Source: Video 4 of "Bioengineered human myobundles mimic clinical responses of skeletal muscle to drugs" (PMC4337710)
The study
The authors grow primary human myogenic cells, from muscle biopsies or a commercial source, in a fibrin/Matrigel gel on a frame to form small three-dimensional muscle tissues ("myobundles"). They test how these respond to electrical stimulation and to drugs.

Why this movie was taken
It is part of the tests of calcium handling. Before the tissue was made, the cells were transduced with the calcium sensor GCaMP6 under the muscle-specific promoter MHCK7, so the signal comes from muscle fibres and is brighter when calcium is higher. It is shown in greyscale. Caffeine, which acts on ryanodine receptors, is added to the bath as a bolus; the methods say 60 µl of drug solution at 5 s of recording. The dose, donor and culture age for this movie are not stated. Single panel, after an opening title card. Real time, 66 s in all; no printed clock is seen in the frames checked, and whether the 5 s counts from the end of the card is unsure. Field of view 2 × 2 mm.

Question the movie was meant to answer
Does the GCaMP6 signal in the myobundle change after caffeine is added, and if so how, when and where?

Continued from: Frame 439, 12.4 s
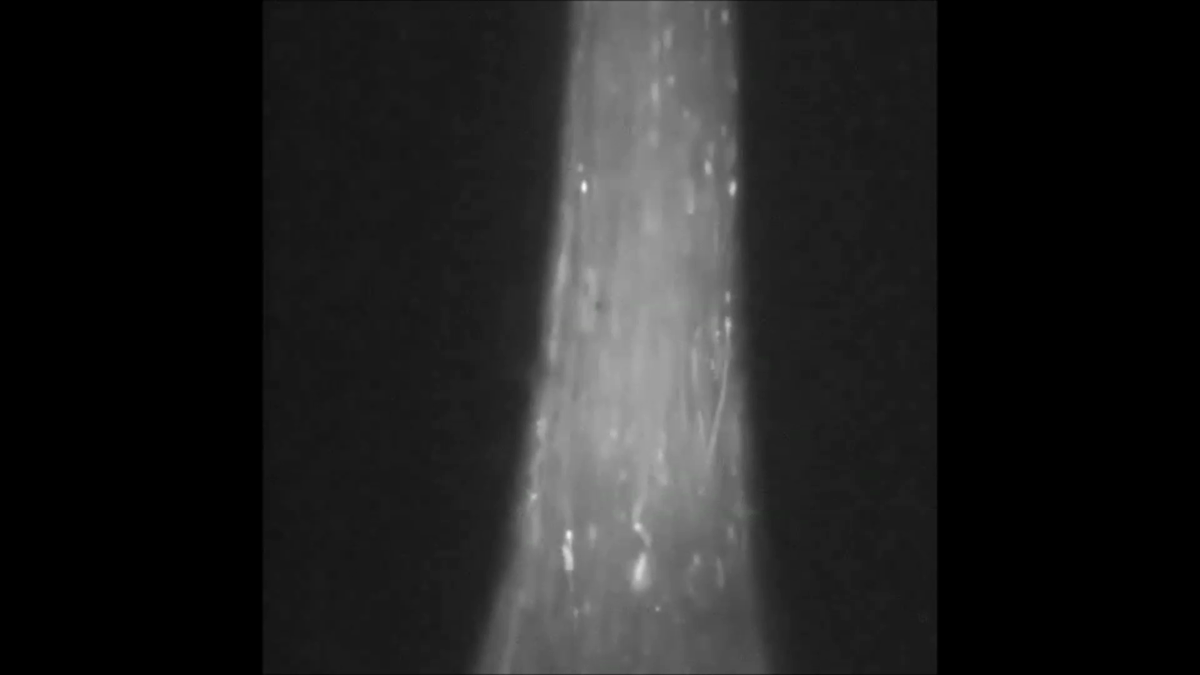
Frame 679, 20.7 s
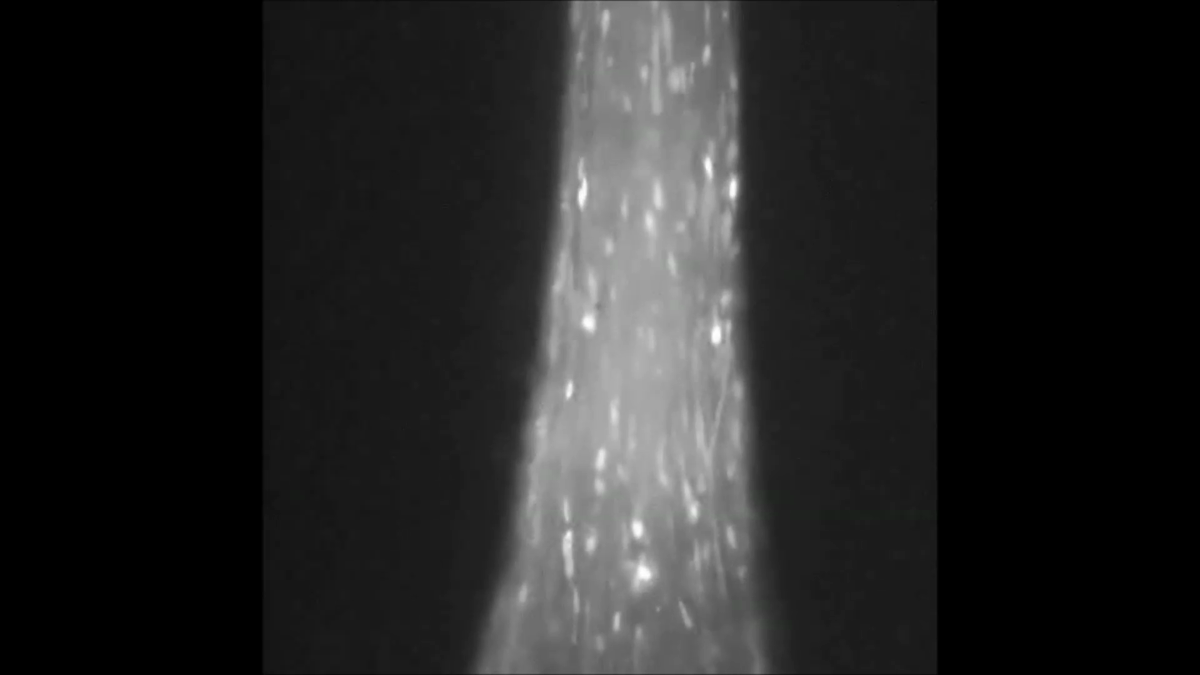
The caffeine response has become tissue-wide: muscle cells across the bundle's full width, from the narrow end to the flare, have raised their calcium. The overall rise above rest is about 30% at the narrow end and a quarter in the flare, but only about 15% in the centre of the mid-bundle. Two recruits show different speeds. A cell near the middle brightens from about 14 to 15 s and keeps strengthening through 20.7 s, too gradual for encoding refresh and slower than GCaMP6 usually responds, so caffeine access or progressive store release probably sets its pace; small molecules would be expected to need roughly ten seconds to diffuse 100 µm into tissue. Another near the edge makes most of its rise within about a second around 16.6 s, as if release reinforces itself once a threshold is passed.

Most responders are short, lengthwise spindles, but a streak about 0.2 mm long in the narrow end suggests that some myotubes respond too. Many cells stay bright, consistent with sustained release. The slender edge fibre stands out slightly less from its brightening surroundings, but its own brightness has not fallen, so it gives no clear sign of recovery. The brightest flared-region cell becomes more compact and irregular, possibly through local contraction, but the bundle's outline holds.

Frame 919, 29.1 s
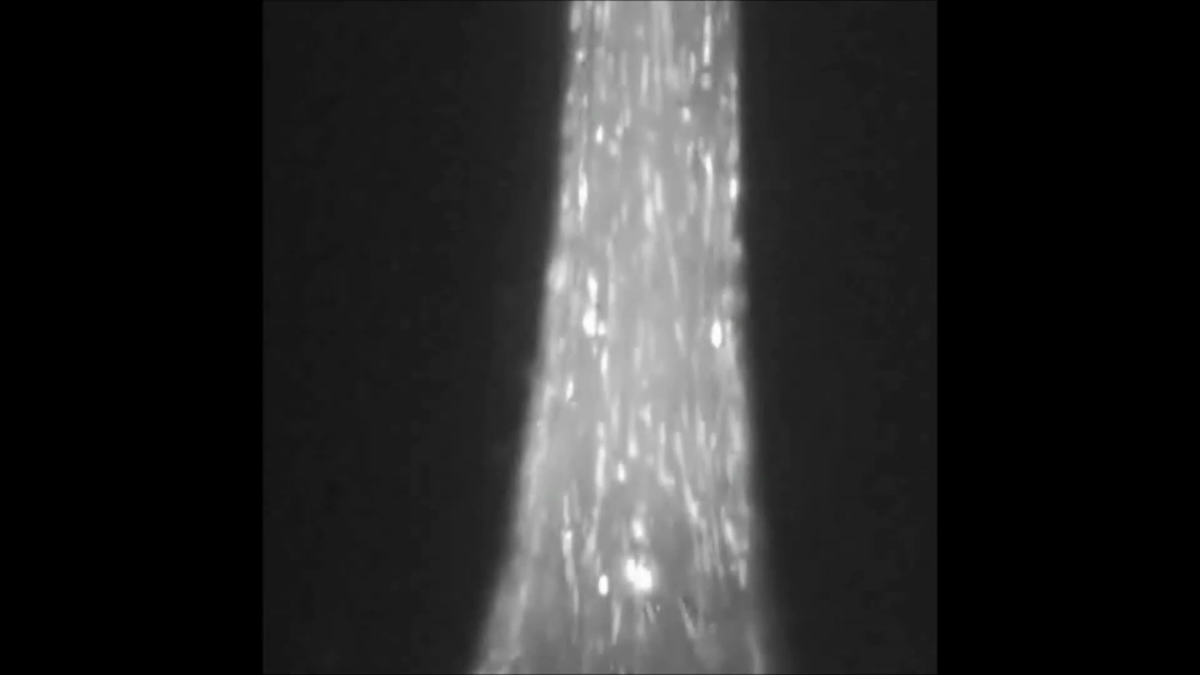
The calcium response is deepening from scattered cells into the aligned muscle fibres: GCaMP6 now rises along many narrow lengthwise streaks as well as in compact cells. New responders near the narrow end appear from about 22 s and strengthen over several seconds. One mid-bundle spindle extends into a streak roughly 0.15 mm long, so some apparent short cells were probably the first visible segments of myotubes. Caffeine may be reaching successive segments, or calcium-induced release may be spreading within the fibre. The diffuse signal between streaks also rises, probably from deeper fibres out of focus. Detail sharpens abruptly at 29.1 s, likely an encoding refresh, so the finest streaks cannot be timed.

Early responders mostly stay bright, consistent with release still outpacing SERCA uptake. The slanted strand beside one edge loses contrast because its surroundings brighten faster than it does; its total brightness still rises, so the glow around it hides whether its own calcium is falling. The flared-region cluster becomes brighter and two-lobed, and a hazy patch on the opposite edge bulges slightly, perhaps from local contraction, although the bundle does not narrow or shift overall.

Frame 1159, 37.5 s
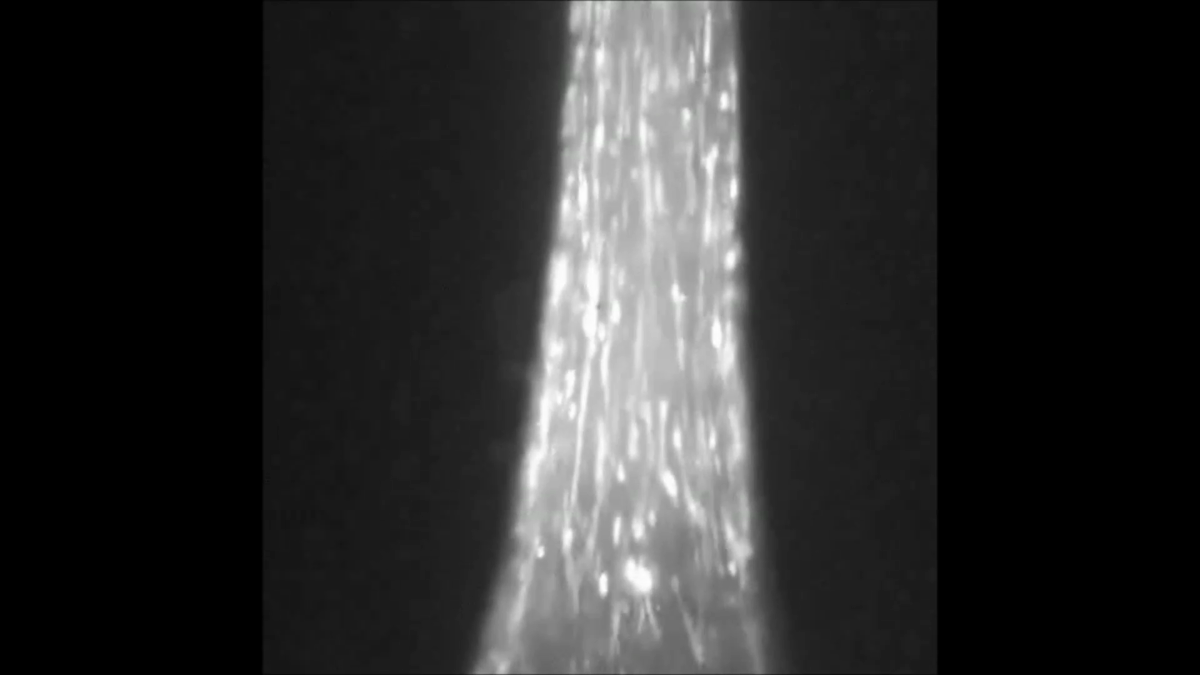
A long, narrow column of muscle now raises its calcium almost together, the fastest event so far over such a distance. The column runs about 0.6 mm from the bright mid-bundle pair toward the flare and continues in line to the narrow end, nearly 1.5 mm in all. Its signal appears first partway toward the flare at about 32.3 s and reaches both ends by about 33.2 s. One very long myotube or several end to end could explain this. An action potential, conducted at about 3 m/s in frog muscle (PMC12143780), would fill it within one frame, so the stagger, if not caused by video encoding, fits regenerative release spreading along the fibre or uneven drug exposure better than one conducted impulse.

Other cells respond more slowly: a point on a slanted central fibre emerges around 33 s and strengthens through 37.5 s, and patches along the column's edge intensify. The flare does not share this rise: its overall signal levels off from about 31 s, so recruitment there pauses while the rest of the bundle climbs. Most earlier responders stay bright, so release probably still outpaces SERCA uptake, though near-saturated signal could hide further rises or slight declines. The bundle's outline still holds, giving no sign of gross shortening, but a held frame could allow tension to rise unseen.

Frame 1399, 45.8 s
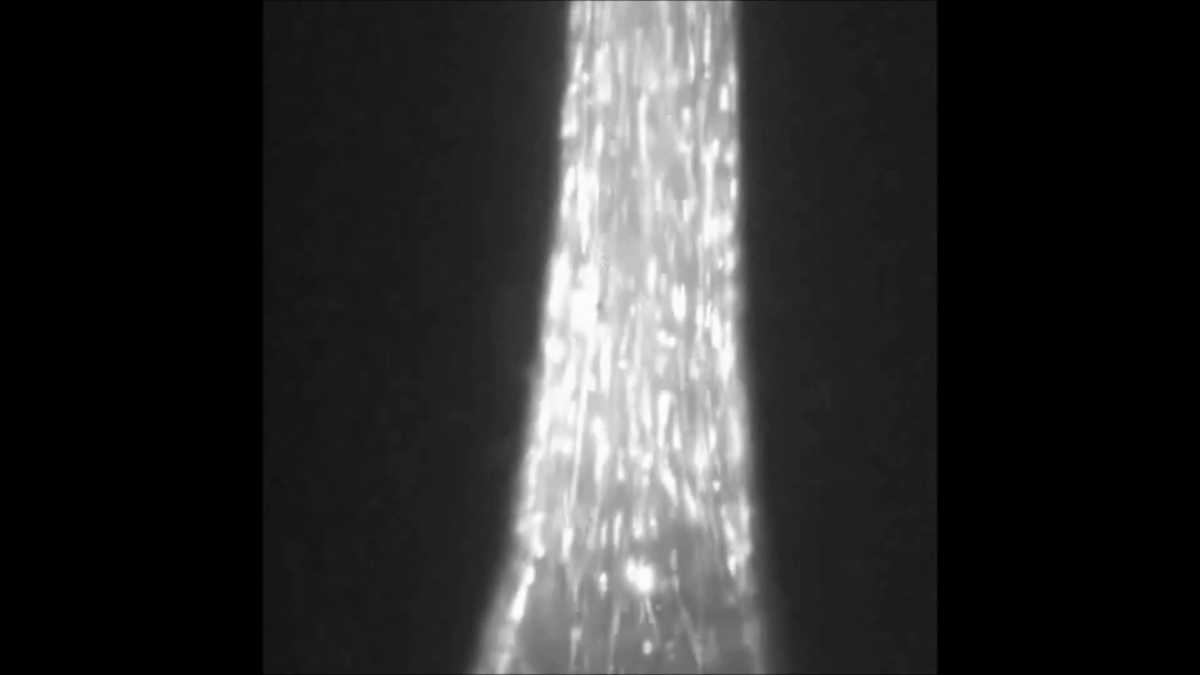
The caffeine response is now filling in the middle of the myobundle, where cells that were silent or faint raise their calcium. Small GCaMP6-bright spindles build up from about 42 to 45.8 s in the formerly diffuse central zone and toward one edge, well after their neighbours. The centre as a whole has also risen least above its own rest, about 1.5-fold against 2-fold at the narrow end. If the focal plane cuts through the bundle, these central cells lie farthest from the bath, so slow drug access could explain the delay; lower sensitivity or less-filled stores could too.

Along the flare's margin, a fibre brightens progressively from about 41 s, though the flare overall barely changes. The pair beside the opposite half's long fibre merges into a near-saturated patch, probably several cells plus out-of-focus glow. The flared-region cluster has stayed bright for over 30 s, so release, perhaps supplemented by calcium entry, still appears to match or exceed clearance. The bundle's outline still shows no gross shortening.

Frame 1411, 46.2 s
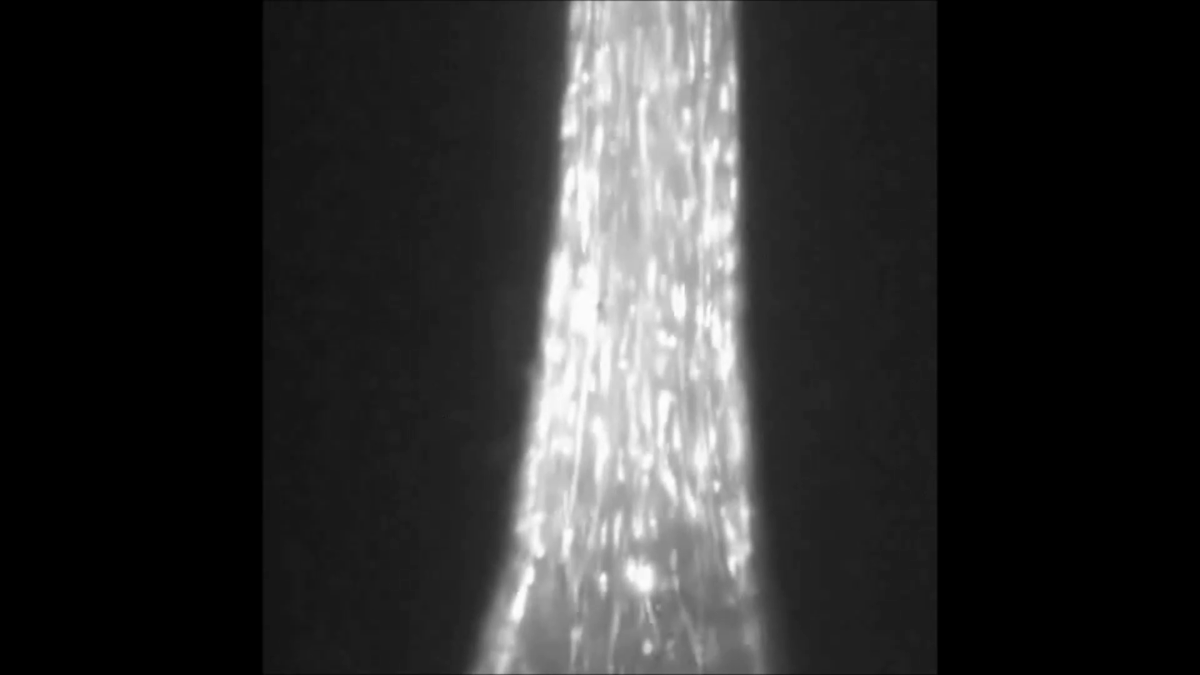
The muscle holds its raised calcium over these 0.4 s. The flared-region cluster, the long fibre, the recently recruited central spindles and the near-saturated patch all keep their GCaMP6 signal and position, and the bundle's outline neither narrows nor shifts. Slight sharpening of some streaks is spread across many cells at once, so it is more likely an encoding refresh than new release.

The lack of visible flicker or twitching fits a maintained caffeine response, with release channels held open and leak still matching or exceeding SERCA uptake, better than synchronous bursts of action potentials. The test is weak, though: GCaMP6 decays slowly enough to blur rapid firing, and saturated cells could hide it. The central recruitment seen over the previous several seconds builds too slowly to register here, so this steadiness does not show that the response has reached its plateau.

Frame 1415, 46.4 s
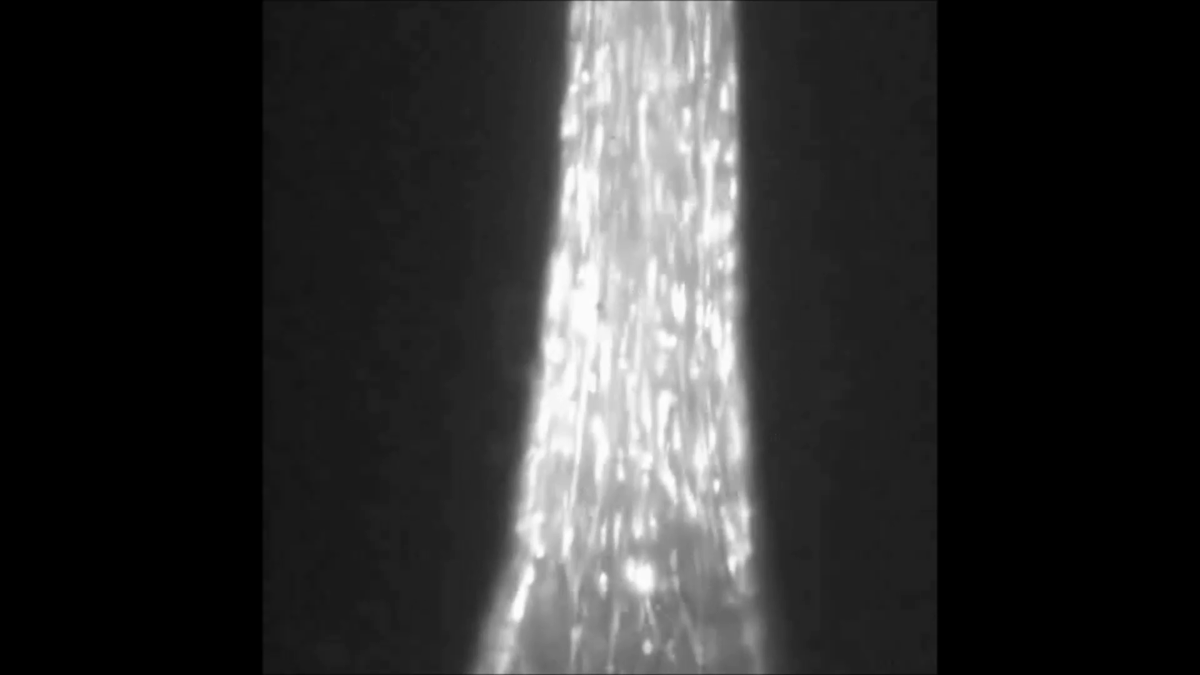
The muscle keeps its calcium raised over these 0.2 s, with no new cell joining and none recovering. The flared-region cluster, the long fibre, the central spindles and the rows of bright cells along both edges all hold their place and GCaMP6 signal. The outline of the bundle does not move, so there is no twitch or gross shortening to report. Slightly crisper streaks and spots appear in a single frame, together with altered grain in the empty bath, so they reflect an encoding refresh and not calcium release.

This steadiness is compatible with caffeine still holding ryanodine receptors open against SERCA uptake, but 0.2 s is too short to test that balance: recruitment here has taken seconds, and GCaMP6 itself would be slow to show a fall. Whether the stores are running down, or the central cells are still being recruited, has to be judged over a longer interval.

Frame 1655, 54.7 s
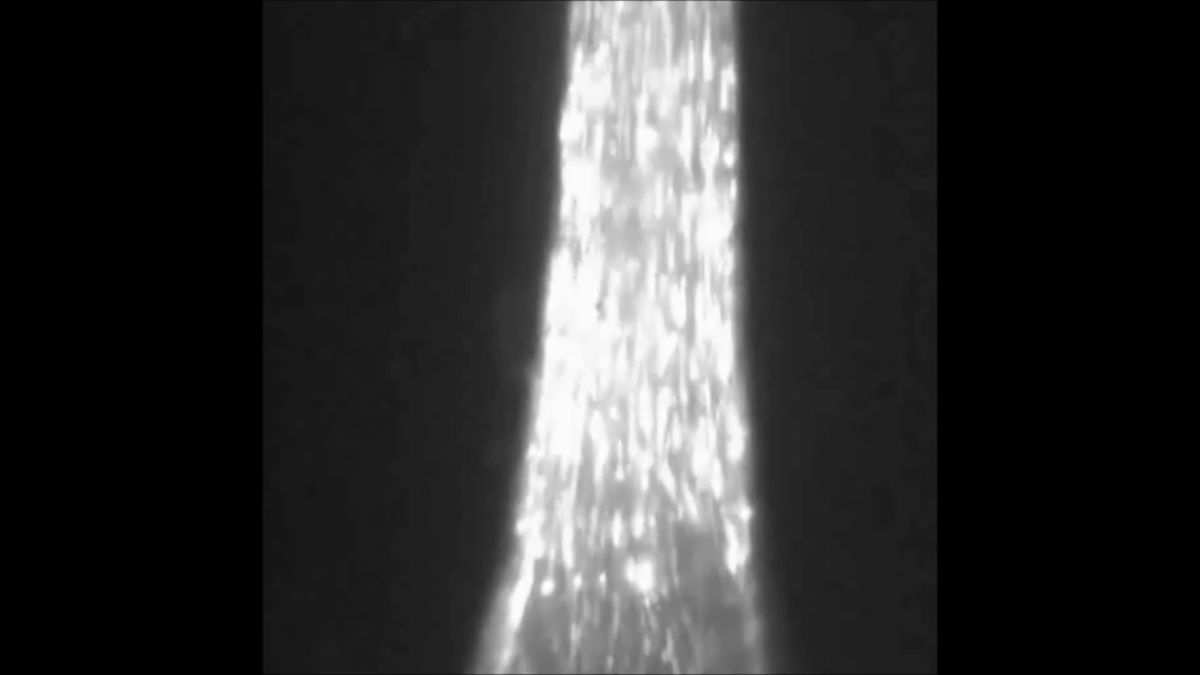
The muscle has not reached its plateau: calcium is still rising almost 50 s after the first cells responded. GCaMP6 builds steadily over these 8 s, not in one step, and separate streaks along one edge of the mid-bundle merge into a broad, near-saturated band that swallows the long fibre. Short spindles also strengthen across the centre and toward the opposite edge, so late recruitment is not confined to cells farthest from the bath. Besides slow caffeine access, differences in sensitivity or store filling, and perhaps store-operated calcium entry, could prolong the rise. Out-of-focus glow from deeper fibres probably helps blur the cells together.

Recruitment remains patchy. Compact cells beside the flared-region cluster brighten from about 50 s to form a short row, while much of the flare and a hazy central patch stay dimmer. The flare was already dimmer at rest, however, and both it and the centre have risen roughly 1.6-fold, so its lower brightness is not by itself evidence of a weaker calcium response; it may have less sensor or fewer cells in focus. Saturation hides whether early responders are still rising. The outline and a dark speck inside the tissue hold their place, so there is no gross shortening.

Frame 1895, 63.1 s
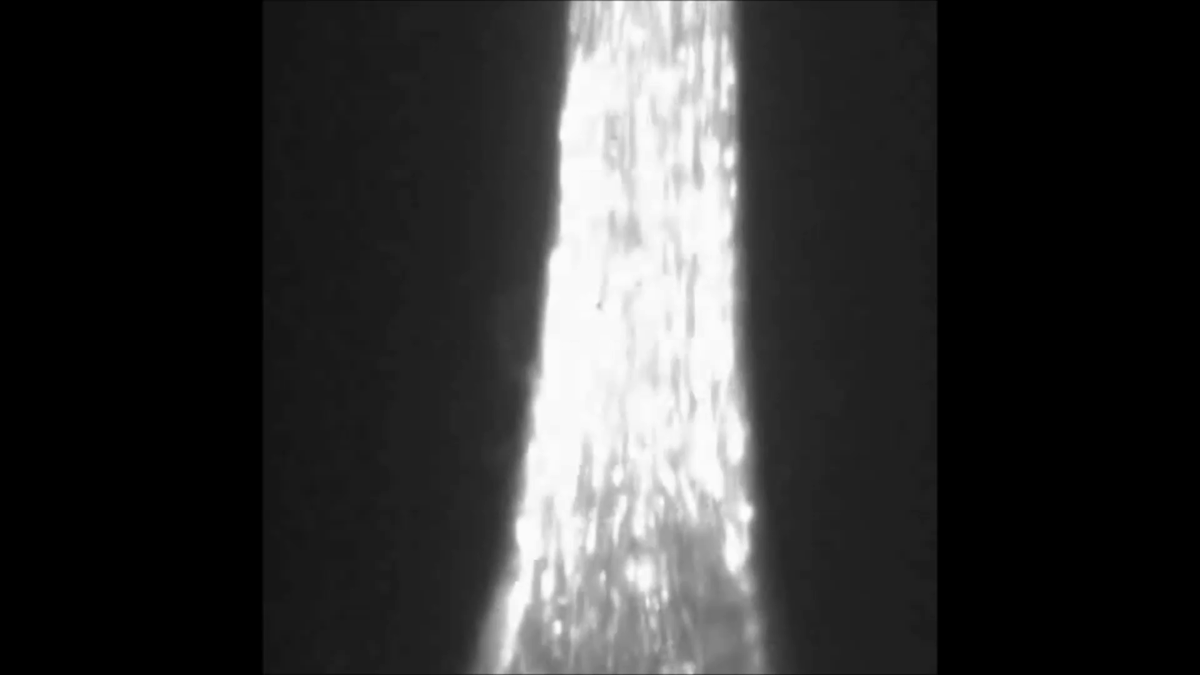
The muscle's calcium is still climbing almost a minute after the first cells responded, and the mid-bundle now acts as a nearly continuous block of high-calcium tissue. GCaMP6 spreads gradually from the leading edge across the centre between 54.7 and 63.1 s, leaving only narrow lengthwise gaps on the opposite side. These may be less responsive or low-expressing fibres, or matrix between cells. The hazy central patch shrinks to slivers, so sparse sensor cannot fully explain its dimness; late responders or glow from deeper fibres are filling it.

The flare is still dimmer, but it has begun to climb again after standing nearly level since about 31 s. It is now about 1.8-fold above its own rest, and a few compact cells beside and below its cluster brighten, so recruitment continues there too.

Caffeine remains in the bath, so continued release, possibly with calcium entry, could sustain the rise, but saturation hides whether early responders are peaking or recovering. The outline and dark speck stay put: no gross shortening shows, though a held muscle could still develop tension.

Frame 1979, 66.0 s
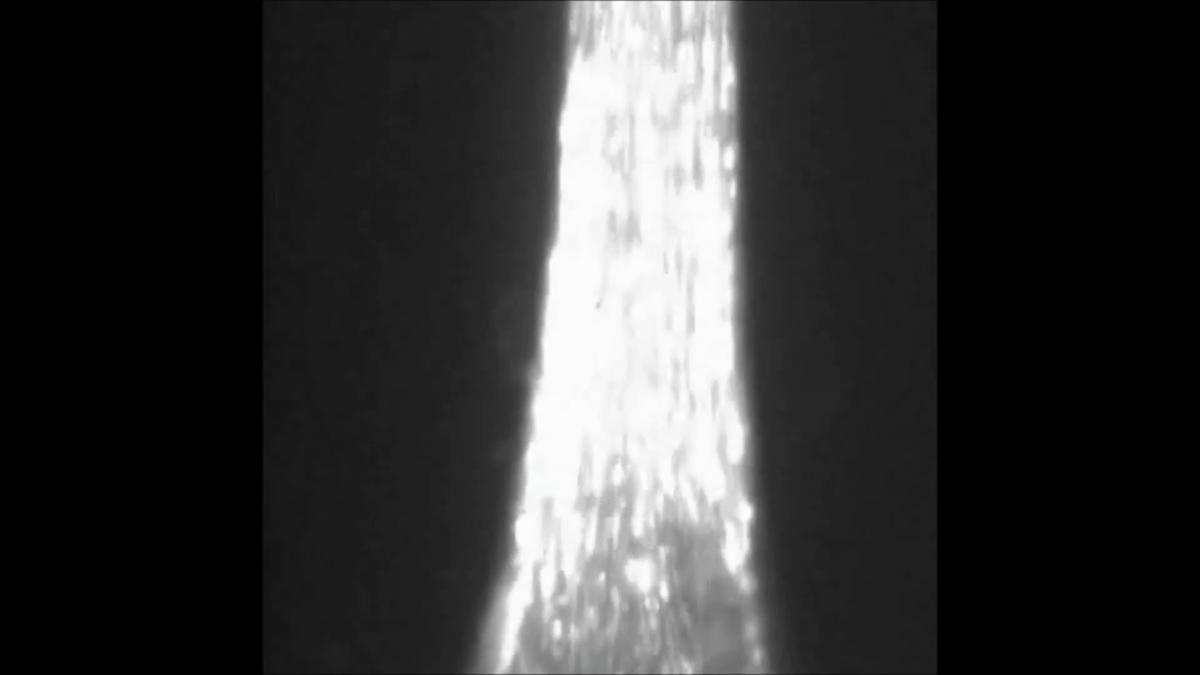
The muscle ends the recording with calcium still creeping upward and no visible recovery, about a minute after the first cells responded. Over these 3 s, GCaMP6 fills more of the narrow lengthwise gaps in the mid-bundle, and the saturated block firms up toward the flare. The dark speck also becomes fainter, probably as glow from surrounding and deeper fibres covers it. In the flare, the cluster and its neighbours stay bright, and the dimmer tissue around them keeps rising, to nearly twice its resting signal; it remains the darkest part mainly because it started darkest.

Such gradual filling fits caffeine-driven release continuing to outpace SERCA, perhaps with calcium entry across the membrane. Saturation, now covering over half of the mid-bundle, hides early responders' peaks, so a steady bright fibre may already be declining.

The response therefore runs from scattered cells, through fibres, to most of the mid-bundle. It supports loaded stores and working ryanodine receptors, although this movie has no vehicle or blocker control to exclude bolus stress. The bundle's outline never shows gross shortening, but tension was not measured here.

